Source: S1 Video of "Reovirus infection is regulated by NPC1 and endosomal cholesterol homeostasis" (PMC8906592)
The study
The authors use human brain microvascular endothelial cells (HBMECs) that are wild type, lack NPC1 (KO), or lack it and have it added back (KO+), and ask whether NPC1, an endosomal-lysosomal membrane protein that moves cholesterol, matters for reovirus infection and, if so, at which step.

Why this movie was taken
It is the wild-type reference for matching movies of KO and KO+ cells. Purified reovirus virions labelled with Alexa Fluor 647 (shown in cyan) were put on the cells at 10,000 particles per cell at 4°C for 45 min to synchronise infection; the inoculum was then replaced with fresh medium and live imaging began. Single panel: virus fluorescence over brightfield (grey), 63x objective. No cell structure is stained. The text gives a frame about every 25 s for 36 min; the printed clock runs from 0 to 38 min 50 s over 67 frames (about 35 s per frame on average). Scale bar 10 µm.

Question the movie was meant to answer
Where are the labelled virus particles in wild-type cells over time, and how, if at all, do their position, movement and appearance change?

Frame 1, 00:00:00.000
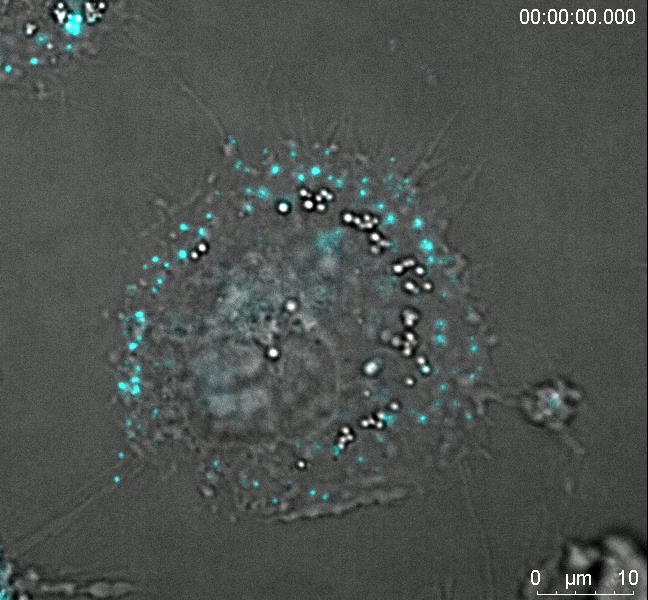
A wild-type brain endothelial cell is at the very start of synchronised reovirus entry. From other work, reovirus binds glycans and JAM-A, is taken up with the help of β1 integrin, largely by clathrin-mediated endocytosis, and travels through endosomes along microtubules. In late endosomes, cathepsins strip its outer capsid, and the resulting particle penetrates the membrane to release the transcriptionally active core into the cytosol. NPC1 exports cholesterol from these late compartments; this cell has it, so its virus traffic sets the reference for the KO.

At 4°C virions attach but endocytosis is largely blocked, and the cell still reflects that. Alexa 647 puncta dot its thin margin, with a few at the bases of the fine filopodia or retraction fibres, while the central cytoplasm and nuclear region hold few sharp puncta. Most virions are therefore probably surface-bound or only just internalised, though one optical plane without a membrane marker cannot tell these apart. Virions are about 85 nm, below the resolution limit, so brighter spots may be clusters. The faint central haze may be out-of-focus virus on the cell's upper or lower surface, or autofluorescence. The unlabelled refractile beads between margin and nucleus are probably lipid droplets, useful as landmarks for inward movement.

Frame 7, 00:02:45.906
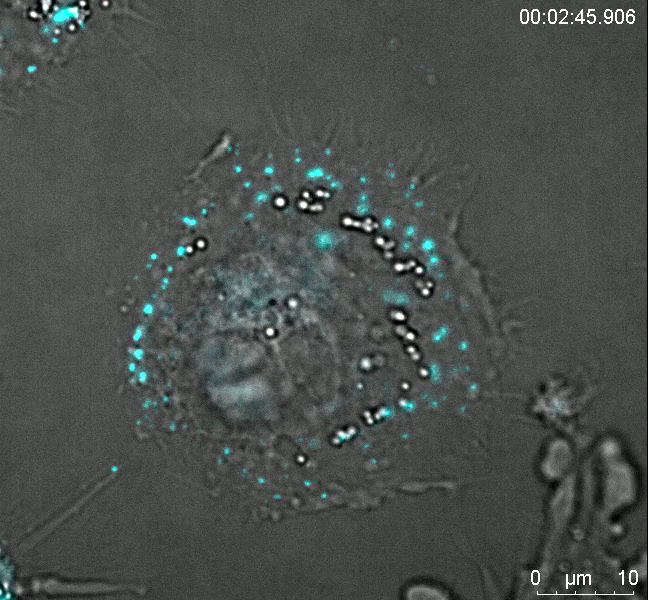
Warming has probably restarted the actin machinery, while most virus has yet to travel far inward. The cell raises mobile ruffles at its upper-left shoulder and pushes a thin lamella outward on the side facing the small satellite fragment. Most virions lag behind that advancing edge, so part of their greater distance from it comes from membrane extension rather than transport. A neighbouring cell also sends large, rapidly reshaping lobes toward this one.

Alexa 647 puncta still ring the periphery, but along the flank opposite the new lamella they gather into fewer, brighter spots about 0.7 µm farther in. A few now lie against the probable lipid droplets. This fits virions clustering on the membrane or collecting in early endosomes, though focus shifts could contribute. The diffuse spot in the cytoplasm between the nucleus and the far droplets, several micrometres from the nuclear edge, becomes more compact without moving much, so at least part of that haze is probably a virus cluster rather than autofluorescence. No perinuclear accumulation has appeared.

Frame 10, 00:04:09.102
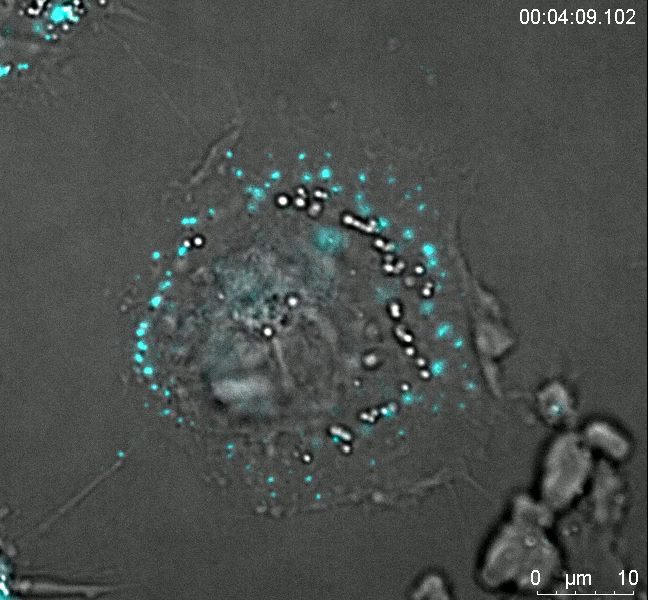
The cell's actin remodelling is still outpacing visible virus transport. On the flank away from the advancing lamella, a string of virions shifts inward together by somewhat under 1 µm, while the nearby droplets barely move. The lower part of that margin draws in too, so retraction or rearward cortical flow carrying attached virus is likelier than motors hauling individual endosomes. The virions may be on the surface or just beneath it.

On the opposite side, the lamellar edge thickens into a dense ruffle, yet most puncta behind it keep their places beside the droplets, with no new perinuclear collection. The neighbour's smooth lobes, probably blebs or folded lamella, reshape within about half a minute and reach the satellite fragment. Another cell's slender process advances steadily by about 1.5 µm with a virion still at its tip.

The spot in the cytoplasm between nucleus and droplets has blurred again in place, so its earlier compaction was probably a focus change.

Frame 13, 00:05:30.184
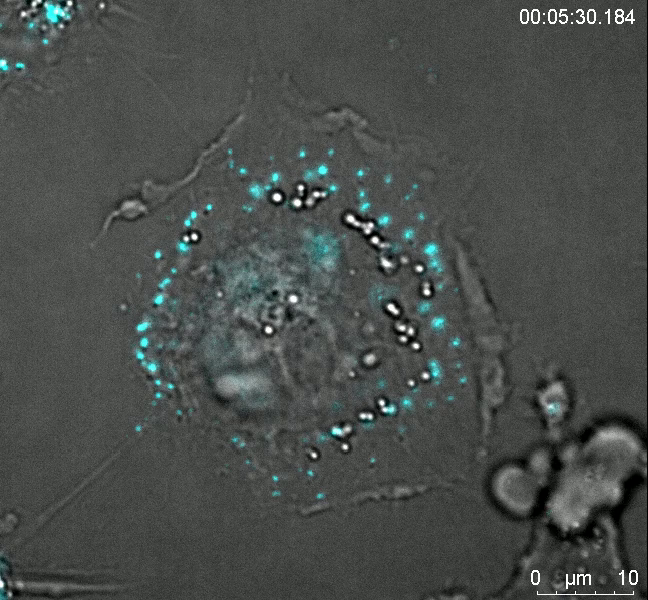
The cell's lamellar actin now probably carries virus rearward. On the side facing the satellite fragment, the outermost Alexa 647 puncta creep inward by 0.3–1 µm in 81 s, while the droplets behind them mostly stay put and the ruffled edge does not retract. That pace, well under 1 µm/min, suits slow retrograde actin flow coupled to surface-bound or just-internalised virions; along filopodia, papillomavirus rides such flow at about 2 µm/min [PMC2518865], and microtubule motors typically run at up to about 1 µm/s. The opposite flank's string of virions has slowed to a few tenths of a micrometre, and the signal between nucleus and droplets remains broad, with no new perinuclear collection.

The cell keeps exploring with its edge: a long, virus-free fold springs from its upper-left shoulder within half a minute, then bends and swells near its end, and another ruffle rises along the top. The virion at the tip of the other cell's slender process travels another 3 µm, close to this cell's margin; the growing process probably pushes it, though it could be riding a fibre that joins the two cells. The neighbour's lobes are now smoothly domed, favouring blebs, which actomyosin contraction could drive.

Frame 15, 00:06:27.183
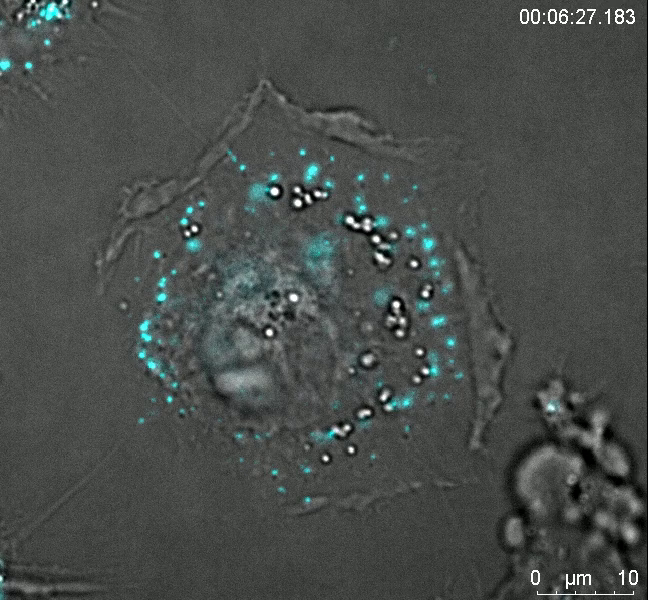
The cell is shifting virus inward in small, local steps rather than sending a wave to the nucleus. Near the droplet pair on its upper-left flank, one bright Alexa 647 spot moves in by nearly 1 µm, mostly in the first half minute, while the droplets drift another way. Bulk flow alone would not easily explain that, so an early endosome is possible, though surface movement remains so too. Near the top, two neighbouring spots converge into one elongated signal, perhaps by clustering or endosome fusion, or simply by overlap. Behind the satellite-facing lamella, the outermost virions creep only about 0.5 µm inward, still consistent with actin flow.

The cell's upper-left fold widens into a sheet and meets the top ruffle at a peak, so protrusion continues almost free of virus. Several droplets regroup, making them less secure landmarks than I assumed. The neighbour inflates one large lobe, then shows many smaller ones, further supporting blebbing.

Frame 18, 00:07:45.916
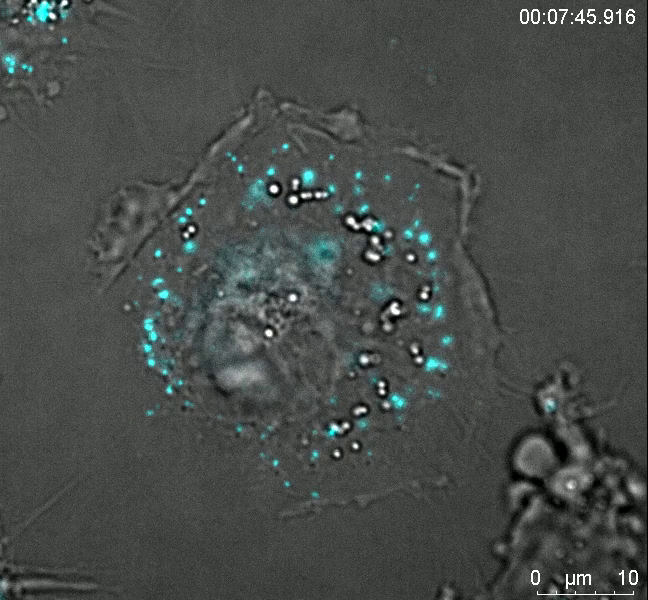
The cell continues to gather virus centripetally, now around most of its margin and into fewer, denser foci. On the satellite-facing flank, an outer Alexa 647 spot moves nearly 2 µm inward, halving its distance to a brighter, slower one until the two nearly touch; just below, an elongated pair becomes one compact spot. Virions on the opposite flank and lower edge creep in by roughly 0.2–0.8 µm. Rearward actin flow, stalling where it meets the thicker cell body, would probably collect virions this way, whether on the surface or in early endosomes. The two signals that met near the top stay together as one rounder spot, favouring clustering over passing overlap.

Meanwhile the dense ruffle facing the satellite flattens from its lower end, leaving fine fibres toward that fragment, while the top ruffle extends into a new corner and the upper-left sheet widens. The spot between the nucleus and the droplets now looks ring-like, probably from defocus. There is still no clear perinuclear accumulation.

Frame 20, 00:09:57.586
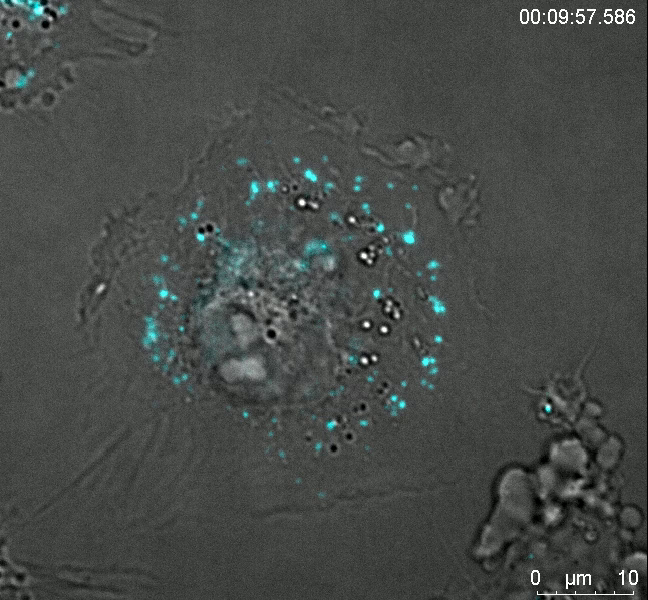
The cell is still holding most of its virus in a ring short of the nucleus, and the focal plane has clearly shifted, since many droplets flip from bright to dark. Two diffuse Alexa 647 patches, one at the top margin and one beside the inner droplets, sharpen almost in place. They are therefore virus at another height rather than new arrivals, so some virus already lay farther in than the sharp puncta implied.

Clustering continues independently of focus: on the upper satellite-facing flank, two spots closed the last 1–1.5 µm between them within half a minute, before the focus changed, and they remain one bright focus. On the upper-left flank, a spot and its neighbouring droplet pair move inward together by over 1 µm, suggesting cytoplasmic flow or cell-body contraction.

The diffuse signal in the cytoplasm, several micrometres from the nuclear edge, resolves into a crescent beside a pale round body, perhaps a vesicle, but perinuclear accumulation remains unproven. The neighbour keeps blebbing, its rounded lobes now crowding the satellite, which retains its virus spot. The weaker ruffles and newly visible radial fibres may partly reflect refocusing.

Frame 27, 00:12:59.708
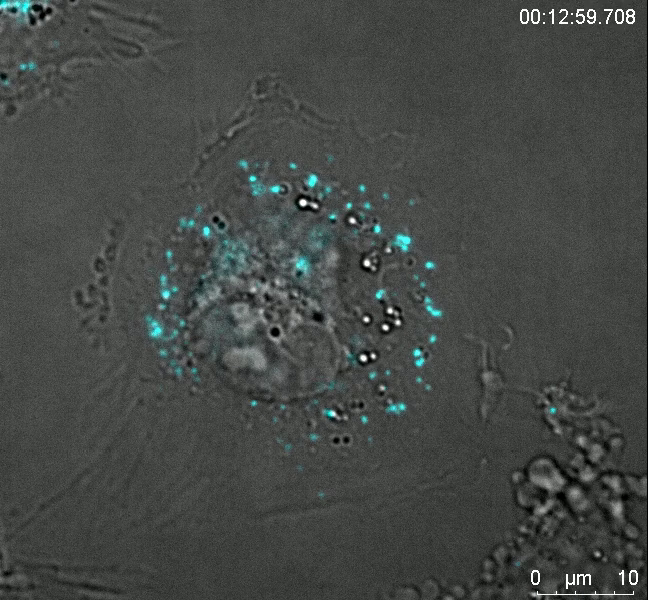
The cell now shows a candidate for internal virus transport, while most virus remains peripheral. The Alexa 647 crescent in the inner cytoplasm holds its place until about 12:09, then compacts and shifts about 1.5 µm toward the nuclear edge within 50 s, leaving the pale body behind and merging with a fainter spot that already lay there. That suits an endosome hauled on microtubules with pauses, though brightening of the older spot or a surface cluster is not excluded. The haze nearby stays put.

The virus ring goes on tightening slowly: its foci creep inward by a median of about 0.5 µm in three minutes, and several on the satellite-facing and lower flanks by 1–1.5 µm. On the upper-left flank, the droplet pair moves away from its virus spot, weakening my earlier idea that one flow carries both.

The cell rebuilds its top ruffle into a pointed corner as the side ruffles fade. Facing the satellite, a thin fold appears and gathers into a branched knot tethered to it, probably adhesion under tension. The neighbour's large lobes retract into smaller ones, as expected of blebs.

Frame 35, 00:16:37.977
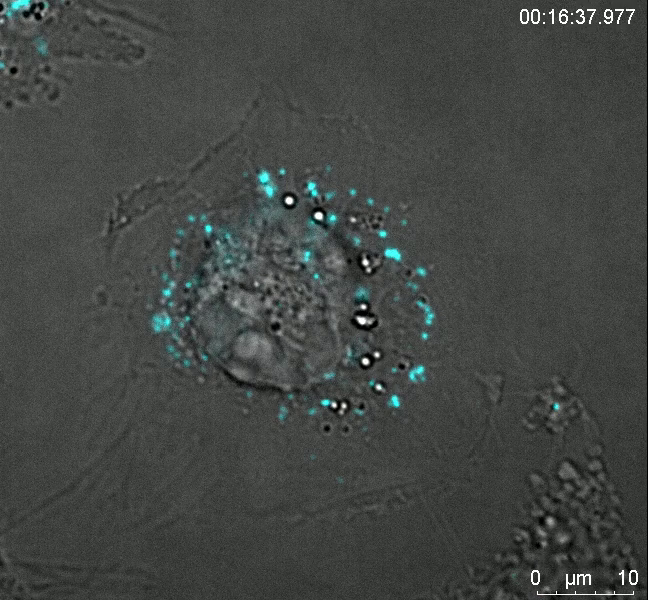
The cell now has some virus well inside the peripheral ring, advancing in isolated steps. Between the satellite-facing margin and the nucleus, an Alexa 647 spot holds still until 13:53, moves about 1.5 µm inward by 14:48, blurs on the way as it changes height relative to the focal plane, then stops. Such a burst between pauses suits motor-driven endosome transport; nearby droplets also gather inward later in the interval, so local cytoplasmic flow could contribute.

The candidate endosome near the nucleus makes no sustained further approach. It appears as several subspots, then as two separate puncta about 2 µm apart, so it was probably a cluster of carriers or a dividing endosome; focus may help resolve them.

The ring keeps tightening, its foci moving in by a median of nearly 0.8 µm: several satellite-facing ones shift 1–2 µm, some inward and one along the margin, and scattered spots near the top draw into a bright pair. Meanwhile, the cell rebuilds its upper-left ruffle into a new corner and disperses the tethered knot. The neighbour's large blebs shrink.

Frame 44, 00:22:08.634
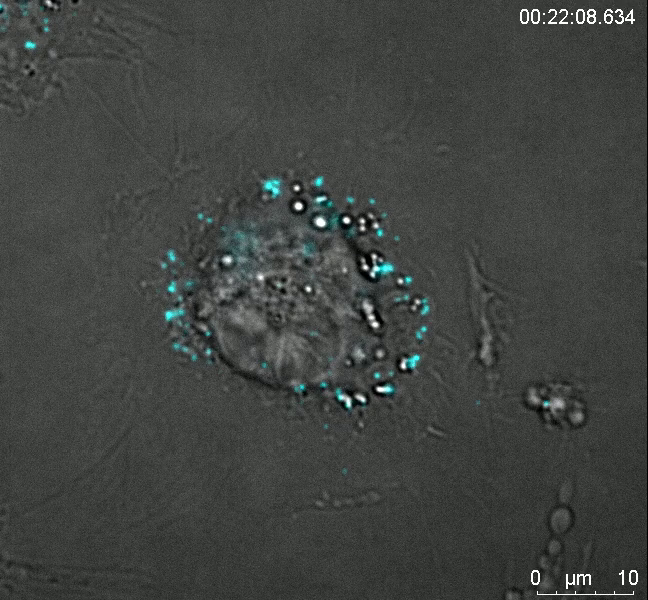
The cell still keeps most virus in its peripheral ring and tightens parts of it. Foci along its top, bottom and satellite-facing flanks move inward by about 1–1.5 µm, one coming up against a droplet cluster, while the satellite-facing edge between them stays put. That uneven creep suits local actin flow or collection of early endosomes better than sustained microtubule transport toward the nucleus.

The two candidate puncta near the nucleus blur in place by 19:57, and the burst-moving spot is lost, as many droplets flip contrast. Refocusing probably explains this, so it is no evidence of uncoating or dye loss. Faint new dots across the nuclear footprint could lie inside or beneath the cell.

The upper-left ruffle vanishes while a virus-free fold rises toward the satellite, so protrusion probably switches sides. The blebbing neighbour withdraws over 10 µm, leaving fibres that bead into spheres, as slackened membrane tethers can; the satellite rounds into lobes and keeps its virus.

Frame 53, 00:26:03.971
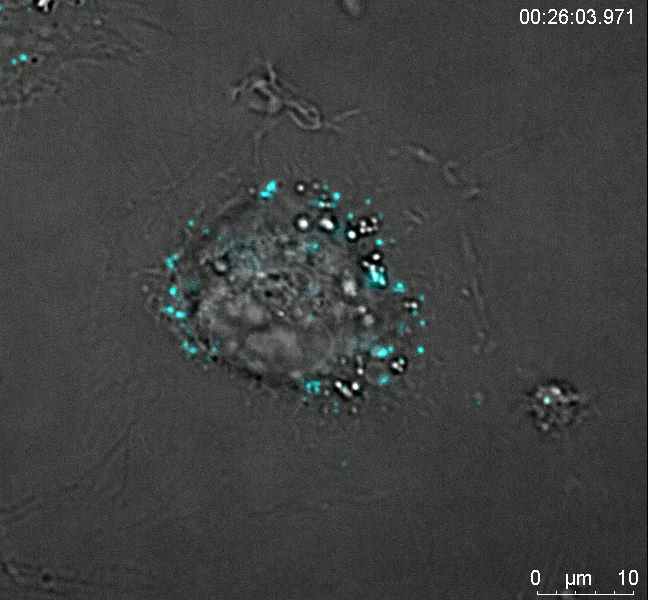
The cell sends a cluster of virus inward in one burst on the satellite-facing flank, the clearest fast transport so far. The bright Alexa 647 focus there stays near the droplet cluster until 25:39; 25 s later that place is almost empty, and a focus of similar total brightness lies about 3 µm farther in, beside a haze already present. The neighbouring droplets barely move and the focal plane stays the same between these two frames, so bulk flow and refocusing are unlikely. A speed of at least 0.1 µm/s suits a motor-driven endosome; in other cells reovirus relies on microtubules and dynein after uptake [PMC7065821]. Elsewhere foci creep about 1 µm or less, and one bunches against the inner droplets. The perinuclear haze fades, probably with focus, and no perinuclear accumulation appears.

The satellite-facing fold disperses, then a virus-free ruffle arcs over the top and crumples into loops. It lies about 10 µm beyond the virus, so the virus ring now marks the edge of the thick cell body, inside a broad, thin lamella. Rearward actin flow could deliver virions there. The neighbour's beaded tethers disappear, and the satellite contracts into a knobbly body that keeps its virus.

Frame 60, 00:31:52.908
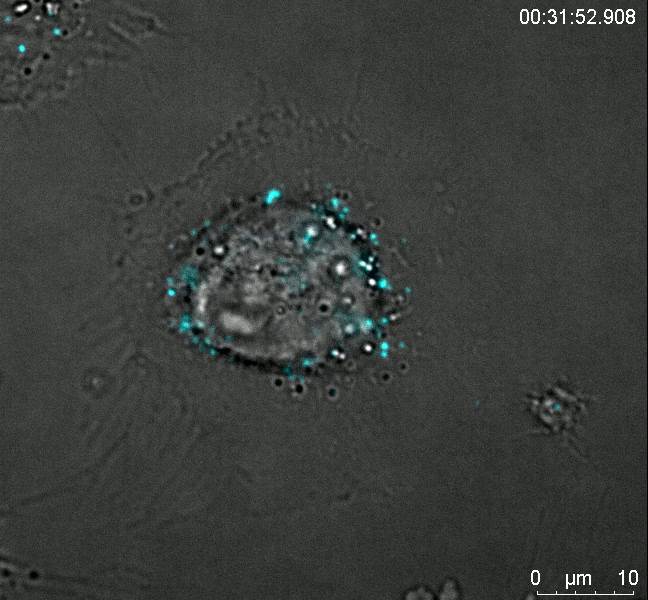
The cell now appears to draw its thick body together on the satellite-facing and lower sides, bringing virus inward with the cytoplasm. Lower droplets and nearby Alexa 647 foci move in by roughly 2–3 µm and those on the lower far flank by about 1–1.5 µm, whereas the upper far flank and top cluster shift by less than 1 µm. Actomyosin contraction would fit, continuing the slow tightening of the virus ring. Much of this appears after 27:45, when a focus change leaves some droplets dark outside the sharper, rounder body outline, so a higher optical section could exaggerate the shrinkage.

The focus that had moved in a burst runs on another 1 µm by 26:29, then slows and brightens within its haze until 27:45, as a motor-driven endosome could on reaching a resting place. It later becomes diffuse and is not seen to go nearer the nucleus. Some virus now sits beside an inner droplet, but most remains around the body's edge, with no clear perinuclear collection.

The top ruffle condenses into a knob and is gone by 29:48; the beaded, virus-free lamellar margin beyond it persists, so the thin lamella has not collapsed with the body. The satellite fragment stays compact and retains its virus spot.

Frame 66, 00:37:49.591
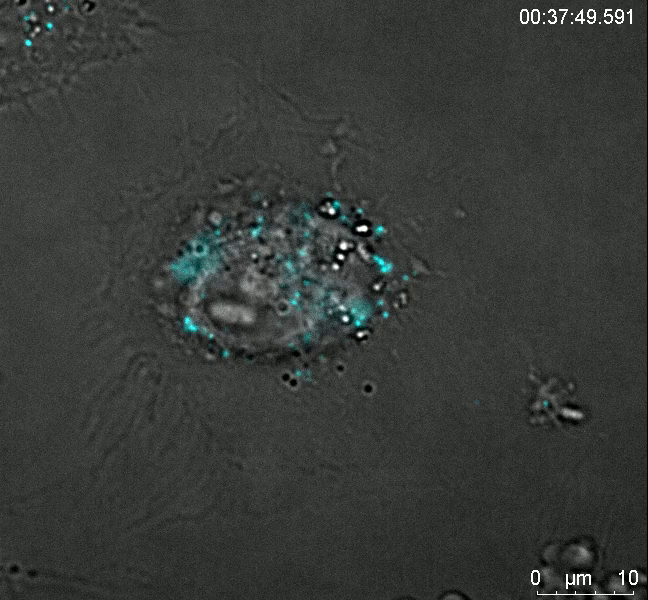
The cell now holds more virus in its inner cytoplasm, giving the clearest sign yet of collection near the nucleus. Only faint haze lay on its satellite-facing side at first; Alexa 647 patches strengthen there from about 33:50 and resolve into several discrete puncta by 36:51, some within a few micrometres of the nuclear edge. These are probably endosomes converging along microtubules, possibly near the late compartments where NPC1 resides. Minute-long gaps prevent tracking them from the margin, and refocusing could reveal virus above or below the nucleus.

The marginal ring thins unevenly: the top cluster shrinks and is lost by 37:49, while foci persist on the lower far flank and satellite side. The upper far-flank signal spreads into a broad haze, probably defocused virus, not released cores.

Several droplets also move inward, and the area enclosed by the outermost virus falls by another fifth as the body's lower edge draws in about 1 µm. Contraction and cytoplasmic flow may therefore still carry part of the virus, although the body's outline softens with focus. Virus-free ruffles still come and go, and blebs from the neighbour reappear.

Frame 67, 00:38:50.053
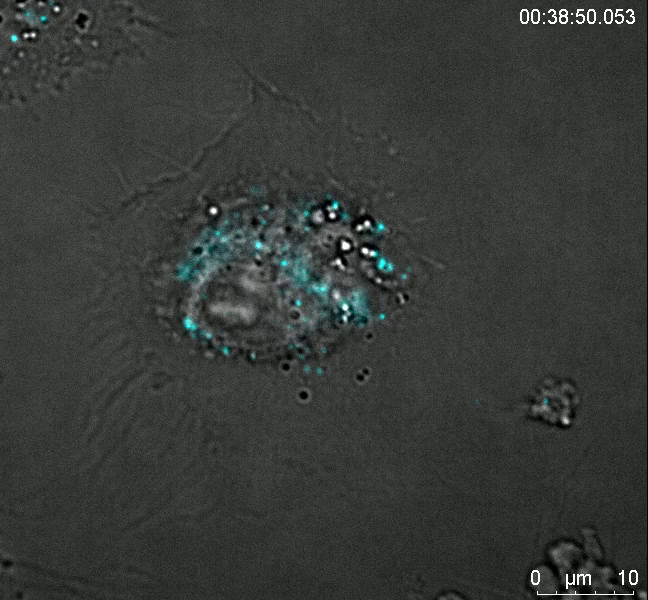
The cell keeps its inner pool of virus and now shows it more densely, so collection near the nucleus looks more than momentary. Between the nucleus and the satellite-facing droplets, scattered Alexa 647 puncta give way to a brighter, patchy band with several sharp foci. The upper far-flank haze becomes a granular arc along the nuclear side, supporting my reading of defocused virus, probably in many carriers at different heights. Endosomes converging along microtubules would fit, but many droplets change contrast or regroup within this minute, so refocusing and cytoplasmic flow contribute.

Foci on the lower far flank and the satellite-facing margin barely move, so entry is still asynchronous after 39 minutes despite the cold synchronisation. The capsid dye alone cannot show whether any virion has uncoated or released its core; the KO comparison should therefore rest on distribution and movement.

The cell meanwhile raises a long, virus-free fold across its upper lamella, and the neighbour's blebs enlarge.

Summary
Reovirus enters by binding the cell surface, being endocytosed and travelling to late endosomes, where, from other work, proteases strip its capsid. NPC1 acts in those late compartments. In this wild-type endothelial cell, Alexa 647 virions dot the margin at 0:00, as expected after cold binding. From the first minutes the cell shifts them inward, mostly at well under 1 µm per minute, and gathers them into fewer, brighter foci (5:30–10:00). The territory enclosed by virus shrinks throughout, from about 950 to 500 µm² by 26:04 and 300 µm² by the end. Rearward actin flow probably carries surface-bound or newly internalised virus to the edge of the thick cell body, and the body itself draws together. Rare bursts suit motor-driven endosomes: about 1.5 µm at 12:09–13:00 and 13:53–14:48, and most clearly 3 µm within 25 s at 25:39–26:04. Most virus stays around the body edge through 26:04, while the lamella beyond is nearly virus-free. From about 33:50 virus appears in the inner cytoplasm, forming a patchy band beside the nucleus by 38:50. Endosomes converging along microtubules would explain this, but focus changes and cytoplasmic flow contribute.

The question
Wild-type cells move virus from a peripheral scatter (0:00) to brighter marginal foci (5:30, 13:00), then hold most at the edge of a tightening body (26:04) before an inner, perinuclear-side pool appears (36:51–38:50). Movement is mostly slow, continuous creep with occasional bursts, and it is asynchronous: some foci remain marginal at the end. Appearance changes from small puncta to clusters and finally patches mixed with puncta. The movie answers the question partly. The redistribution is clear, but one optical plane, sparse frames and focus steps in the three long gaps (before 9:57, 19:57 and 29:48) prevent tracking most virus from margin to interior; signal lost at these steps is not uncoating. It cannot show the moment of uptake, compartment identity, uncoating or core release. In the matching movies, the KO and KO+ cells also gather virus beside the nucleus, the KO cell from about 7 min and densely by 22 min, so this inward transport does not need NPC1; one cell of each cannot rank their speeds.

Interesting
1. The cell's ruffles and outer lamella stay almost virus-free. Rearward actin flow may clear virions toward the body, or new membrane may form after inoculum removal. I am fairly sure of the pattern, not the cause. Actin labelling, CK-666 or blebbistatin, and adding virus after warming would separate these.

2. The cell body compacts through much of the movie while its lamella persists, and a neighbour blebs and withdraws. The KO cell also compacts beside a blebbing neighbour, so loss of NPC1 is not required to see or to abolish this. Actomyosin contraction, high virus load, cooling or light stress could be responsible; focus steps may exaggerate it. I am fairly confident of the compaction, not of its cause. Mock-infected cells, lower doses, less illumination and z-stacks would test this, and whether contraction alone moves virus inward.

3. The satellite fragment keeps a virus spot throughout, its brightness varying with focus. It may bind virus without transporting it far, perhaps lacking organised microtubules, or simply be too small to show transport. Confidence is low. Membrane and tubulin labels, plus antibody against surface virus in unpermeabilised samples, would tell.

